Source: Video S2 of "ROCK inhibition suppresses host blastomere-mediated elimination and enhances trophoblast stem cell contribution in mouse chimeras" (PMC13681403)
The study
The authors inject about 10-15 fluorescent donor stem cells into each 8-cell mouse embryo, culture the embryos, and follow what becomes of the donor cells. They also test drugs, including inhibitors of the kinase ROCK.

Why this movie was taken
To watch donor trophoblast stem cells (TSCs) and host embryo cells (blastomeres) live after injection. It is most likely the control without ROCK inhibitor; a companion movie shows embryos with the ROCK inhibitor Y-27632, and no label in the frames names the treatment. Donor TSCs express GFP (green). F-actin is magenta, probably from the live dye SPY650-FastAct listed in the methods. One confocal field holds several embryos, some cut by the edge; two dotted white circles mark regions chosen by the authors. The printed clock runs from 0 to about 2 h 6 min; the methods give one image every 40 s for live imaging. The scale bar is cropped, so its value is unknown.

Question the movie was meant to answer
How do donor TSCs and host blastomeres behave where they meet, and how is F-actin distributed there over time?

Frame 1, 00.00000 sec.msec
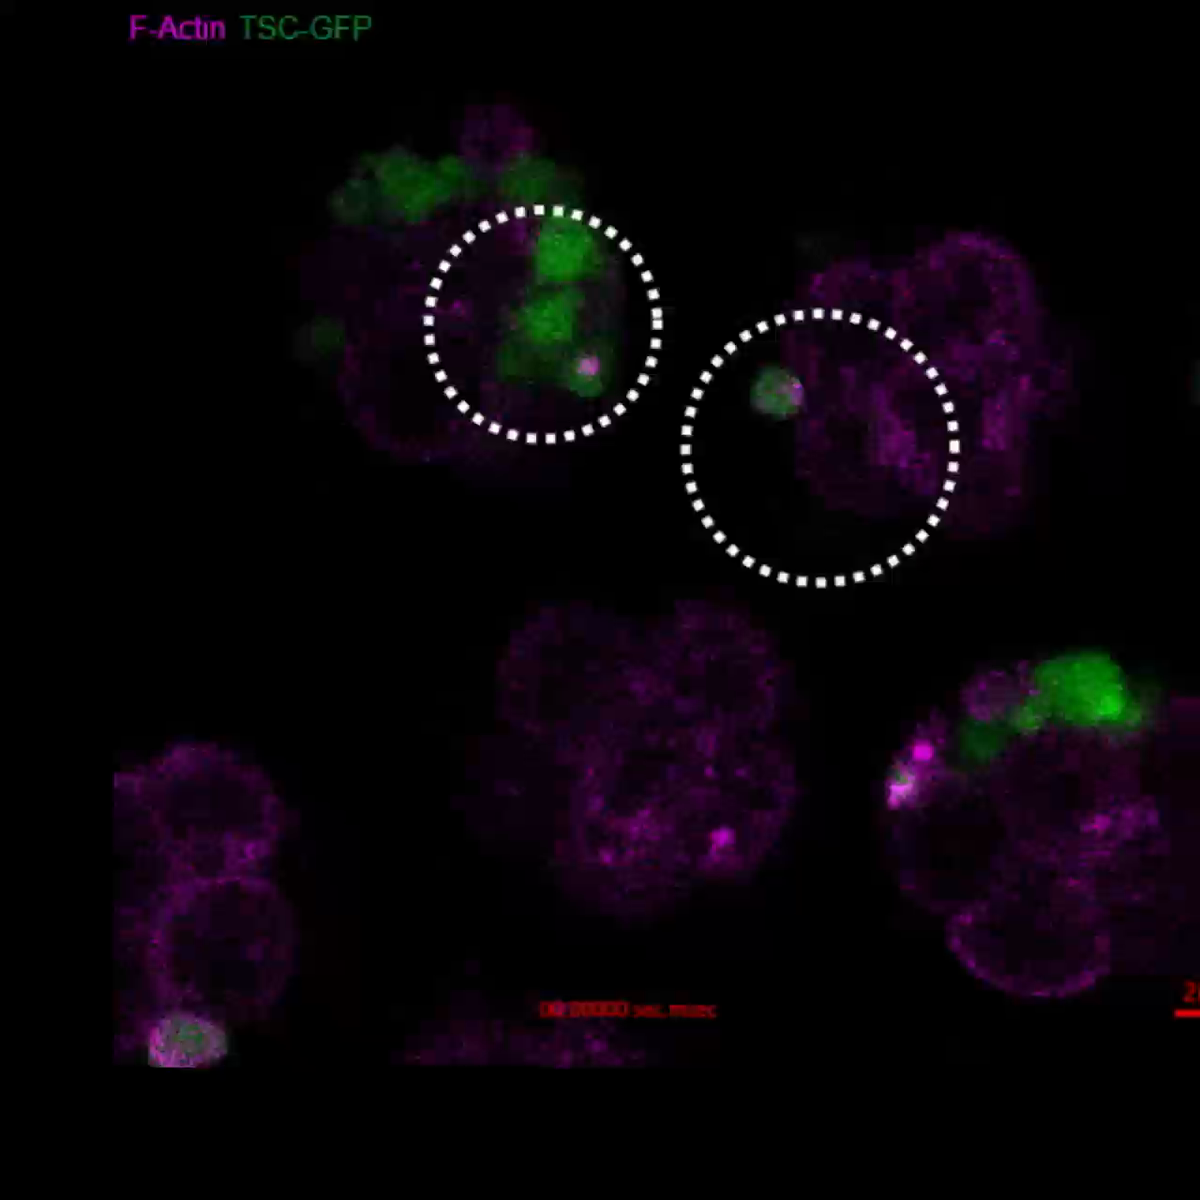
Most embryos here are clusters of large host blastomeres, with much smaller GFP-expressing TSCs against them. At the 8-cell stage, blastomeres normally compact: E-cadherin joins neighbouring cells, while the actomyosin cortex, tensed partly through ROCK, pulls their free surfaces in and spreads their contacts. TSCs represent trophectoderm, a lineage hosts have yet to form. A donor could join by adhering and balancing tension with its neighbours, but it could also stay outside, die, or be taken into a host cell. In entosis, known from other cells, an adherent, contractile cell pushes into its neighbour and needs ROCK to do so [PMC11059358]. The movie asks which of these happens, and what F-actin does where the two cell types meet.

For now the donors are neighbours of the host cells rather than clearly part of the embryo. In the first circled region, several TSCs form a chain that lies against or over host blastomeres, and the lowest carries a compact F-actin focus. In the second, a lone rounded TSC touches or nearly touches a blastomere, with F-actin concentrated on its host-facing side. That could be a nascent contact, a bleb or a dying cell's condensed cortex; one frame cannot decide. Host F-actin is fainter, outlining rounded cortices and strengthening in patches between blastomeres. Several embryos remain distinctly lobed, so compaction is probably incomplete, although a single optical plane cannot show every contact or whether a donor lies inside.

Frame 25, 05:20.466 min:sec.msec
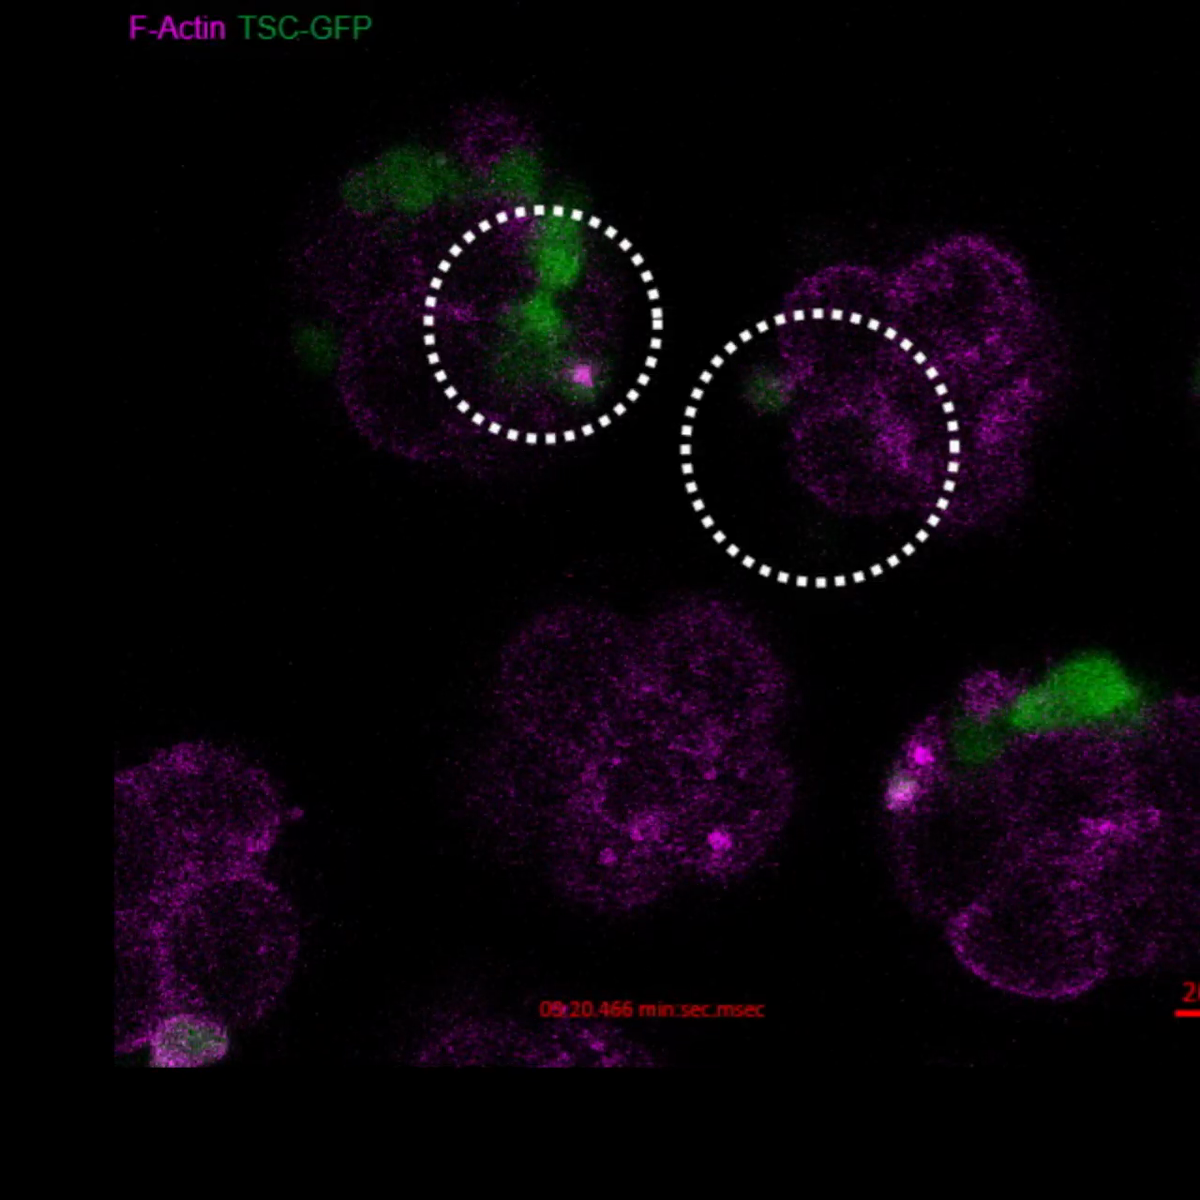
The donor TSCs are reshaping within minutes, while the host blastomeres hold their form. In the first circled region, the chain of TSCs stays together but its upper members become narrower and more drawn out. On the lower right embryo, the lumpy TSC group becomes a smoother wedge tapering along the host surface. Such changes probably reflect the TSCs' own cortical contractility and adhesion to one another, though rolling through the optical plane could contribute. Neither group has visibly pushed between blastomeres.

The clock now reads about 3:20, and the lowest TSC of the chain has kept its F-actin focus throughout, longer than a typical bleb lasts, so a stable actin-rich structure or condensed cortex is likelier. The lone TSC in the second circle loses about two fifths of its GFP signal within about 50 s, then stays dim near the notch between two blastomeres. Its host-facing F-actin persists at least to 3:20, though it partly overlaps host cortex. A shift out of focus best explains the dimming, and whether a contact is forming stays open. Host embryos remain lobed, with no clear progress in compaction.

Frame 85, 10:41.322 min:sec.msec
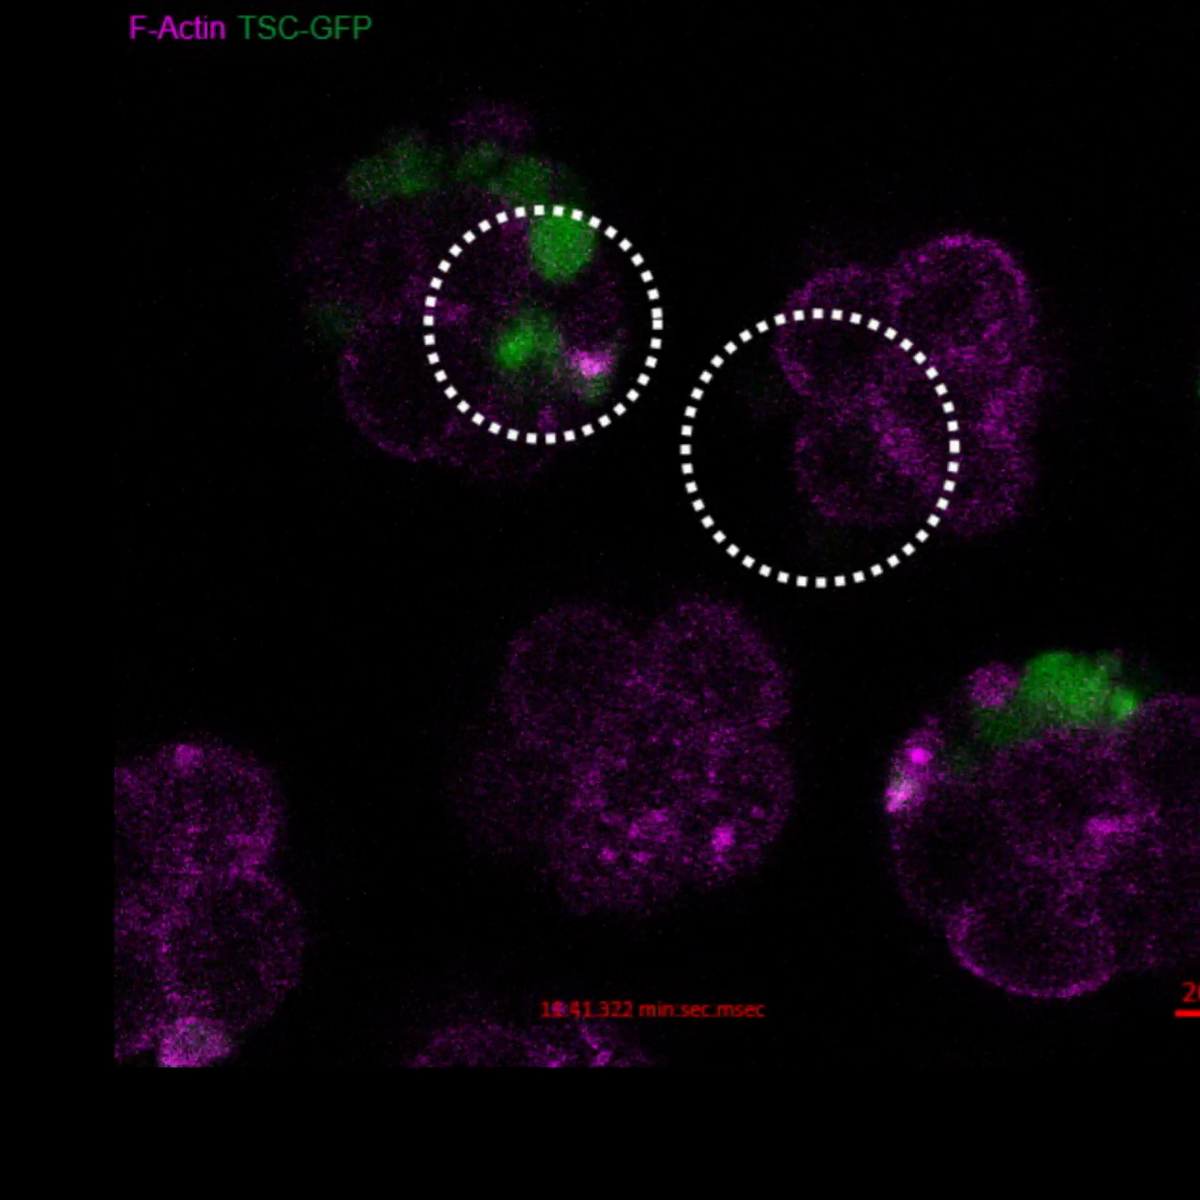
The donor TSCs' contacts and shapes remain labile, with no sign yet that they are spreading into the host. In the first circled region the chain comes apart in this plane: its narrow link disappears, the upper TSC rounds up, and a dark gap opens above the lower cells. Cortical tension outpulling TSC-TSC adhesion would explain this, but the bridge may have tilted out of focus. The lower TSC's F-actin focus persists and broadens late, so local actin assembly or cortical condensation may be continuing.

On the lower right embryo, the TSC group pinches at a waist, thickens into a blunt mass, then ends lumpy with a small GFP-positive bud. The earlier wedge was therefore a passing shape, not steady spreading; blebbing is likely, early fragmentation possible. The lone TSC in the second circle is now almost undetectable, having probably left the plane, though lysis is not excluded. Blastomeres remain lobed, without visible further compaction.

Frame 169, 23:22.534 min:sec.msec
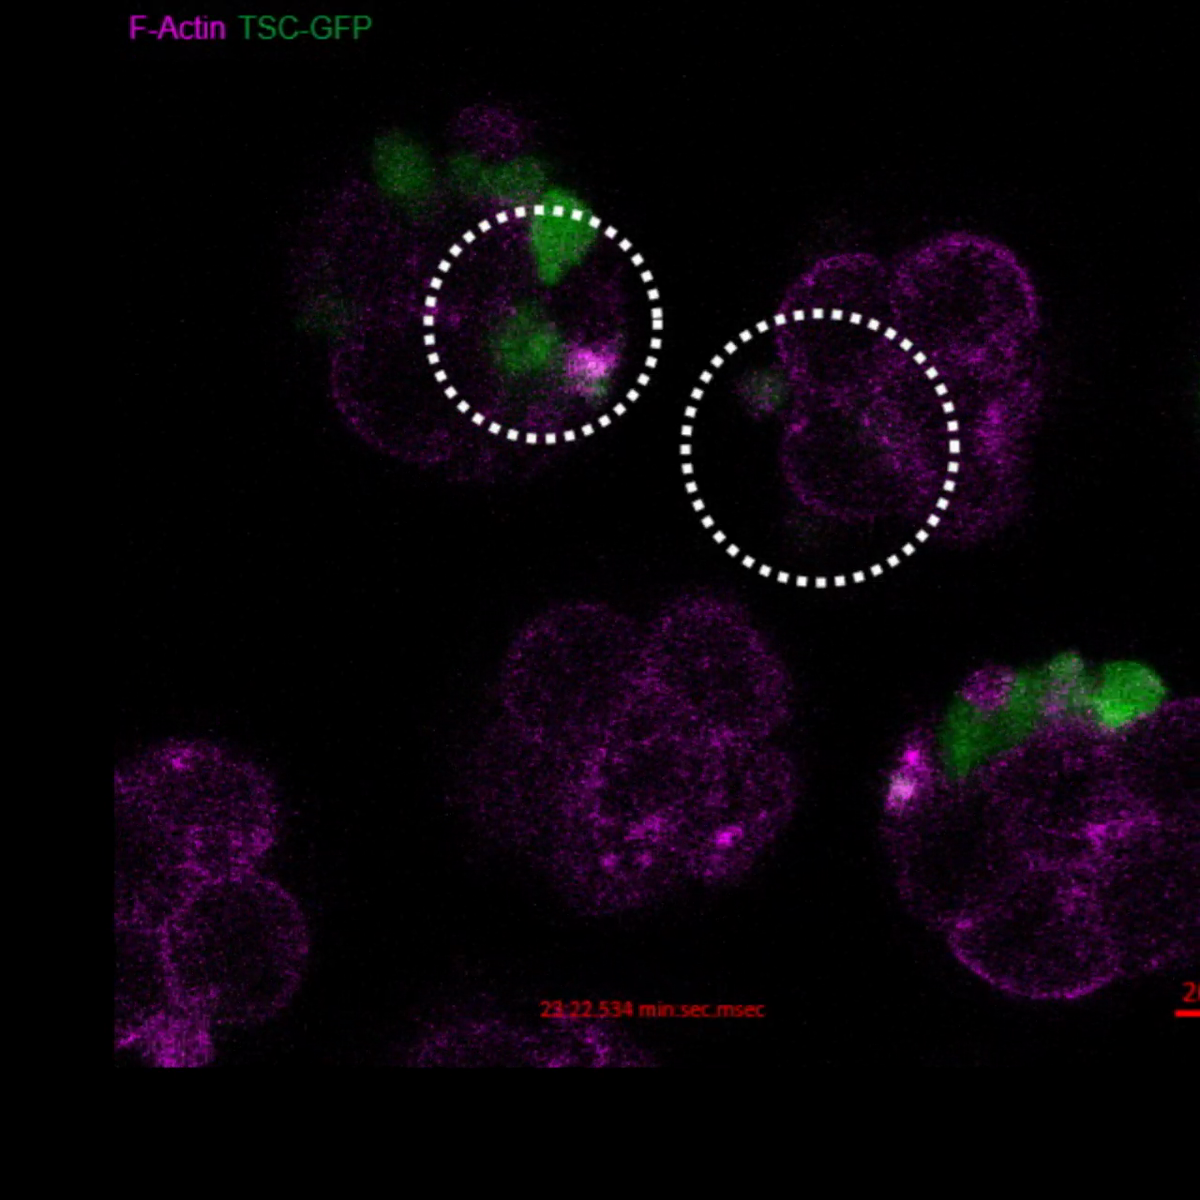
The donor TSCs keep rearranging on the embryo surface without inserting between blastomeres. On the lower right embryo, the lumpy TSC mass first smooths into a dome, so the small bud did not lead to fragmentation. After about 20:52, within roughly 2.5 min, the group stretches along the host: one bright TSC rounds up at the far end, a dimmer one extends down the host surface, and between them lies a GFP-poor, F-actin-containing part. Weak TSC-TSC adhesion under cortical tension would let the mass loosen this way, though a hidden cell rolling into the plane could look similar.

In the first circled region, the upper TSC changes from round to a wedge pointing toward the lower cells, without visibly rejoining them. The F-actin focus has now lasted over 23 min, favouring a condensed cortex or stable assembly.

The lone TSC reappears, small, dim and rounded beside the same notch, making the suggested lysis unlikely; it shows no spreading. Host embryos remain lobed.

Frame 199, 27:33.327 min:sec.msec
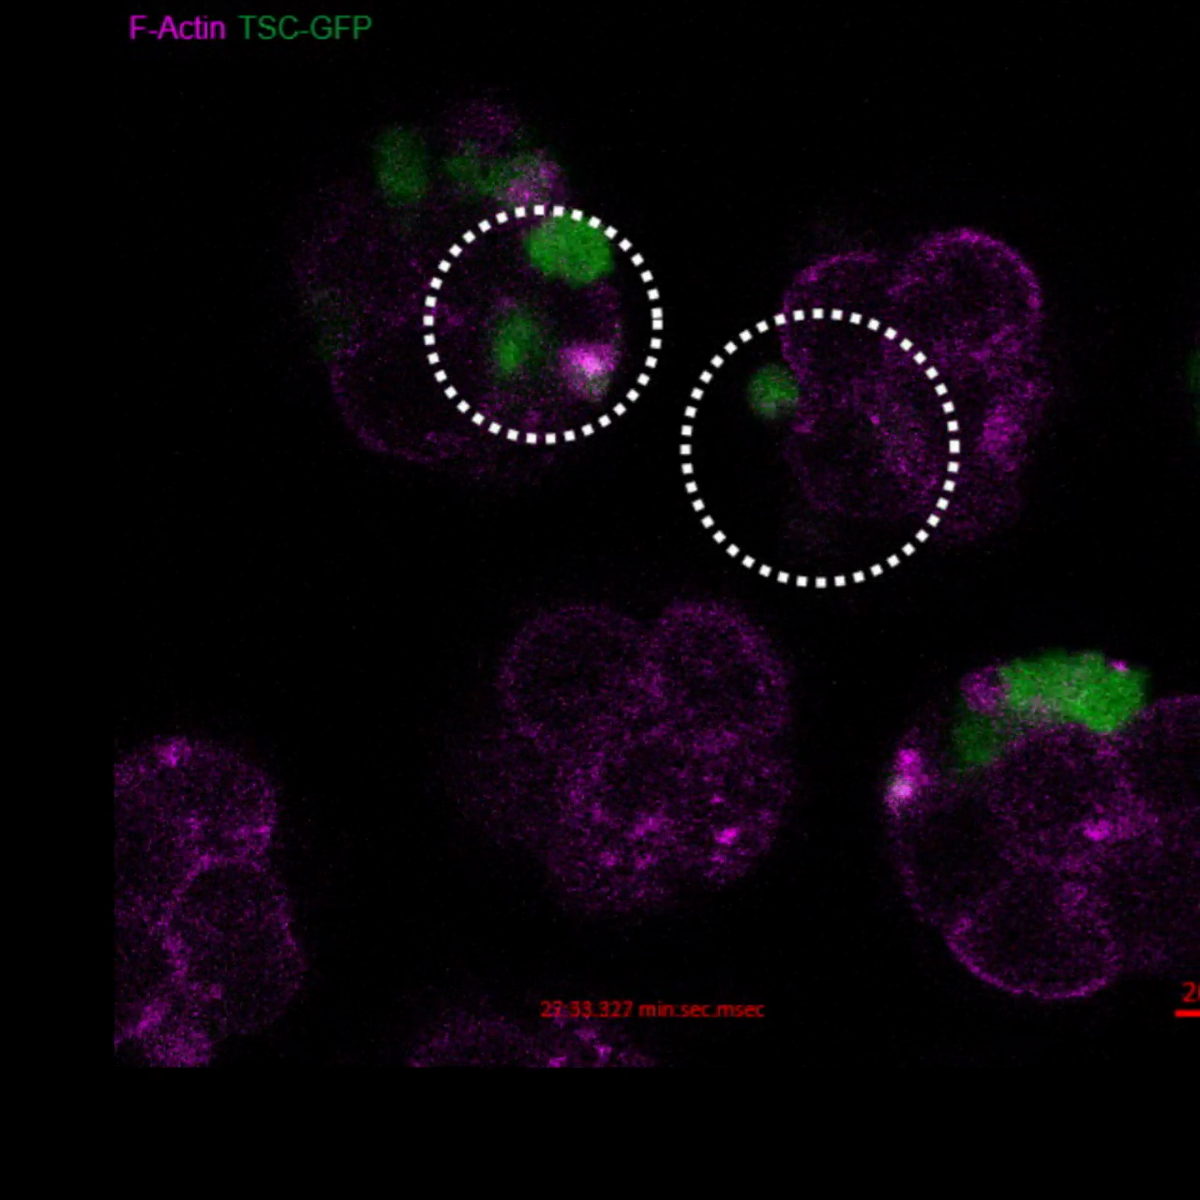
The donor TSCs again favour each other over the host. On the lower right embryo, the GFP-poor gap fills by about 25:02, and two bright TSCs abut with a narrow contact that flattens into a continuous, smooth-topped band by 27:33. The dim TSC extending down the host surface shortens. This weakens my earlier idea that the mass was loosening: TSC-TSC adhesion is probably holding, although a bright TSC rolling into the plane could also have filled the gap. No TSC enters between blastomeres.

In the first circled region, the upper TSC retracts its point and rounds into an oval, so the wedge was not a lasting reach toward the lower cells. Cortical tension would do this. The F-actin focus persists beyond 27 min.

The lone TSC brightens from about 25:52 while the adjacent lower blastomere's cortex fades, so a focal shift is likely. Now clearer, it is still round with little host contact, arguing against adhesive spreading.

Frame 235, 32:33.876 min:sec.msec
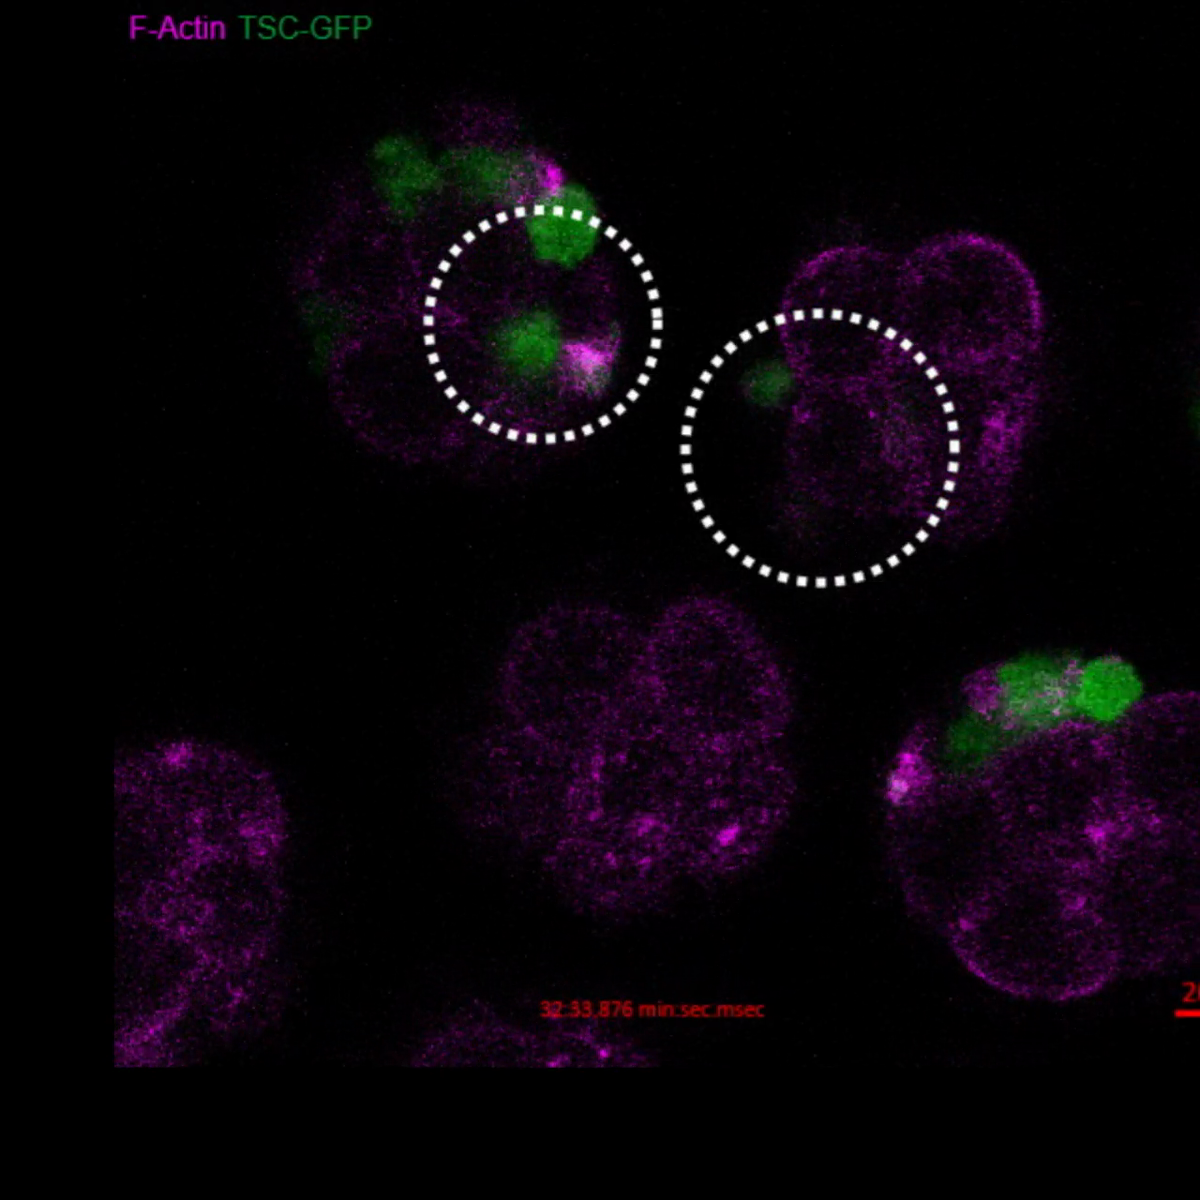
The donor TSCs keep remaking contacts with one another, while their hold on the host stays weak. In the first circled region, the upper TSC shifts toward the F-actin-rich donor above it, and a compact F-actin spot becomes distinct where they meet by about 29:13, then persists. This could be actin gathering at a new TSC-TSC contact, or one donor's condensed cortex turning into the plane. The upper TSC points toward the lower cells near 30:53, then rounds up again without bridging the gap. Below it, the neighbour of the long-lived F-actin focus broadens until the two appear to touch.

On the lower right embryo, a notch reappears as the outer TSC rounds up but stays attached. The smooth band at 27:33 was therefore a transient state, not lasting flattening; cortical tension probably still competes with adhesion.

The lone TSC nearly vanishes by 29:13, then returns round in the same place by 32:33, further supporting focal movement over lysis. No TSC visibly inserts, and host blastomeres remain lobed.

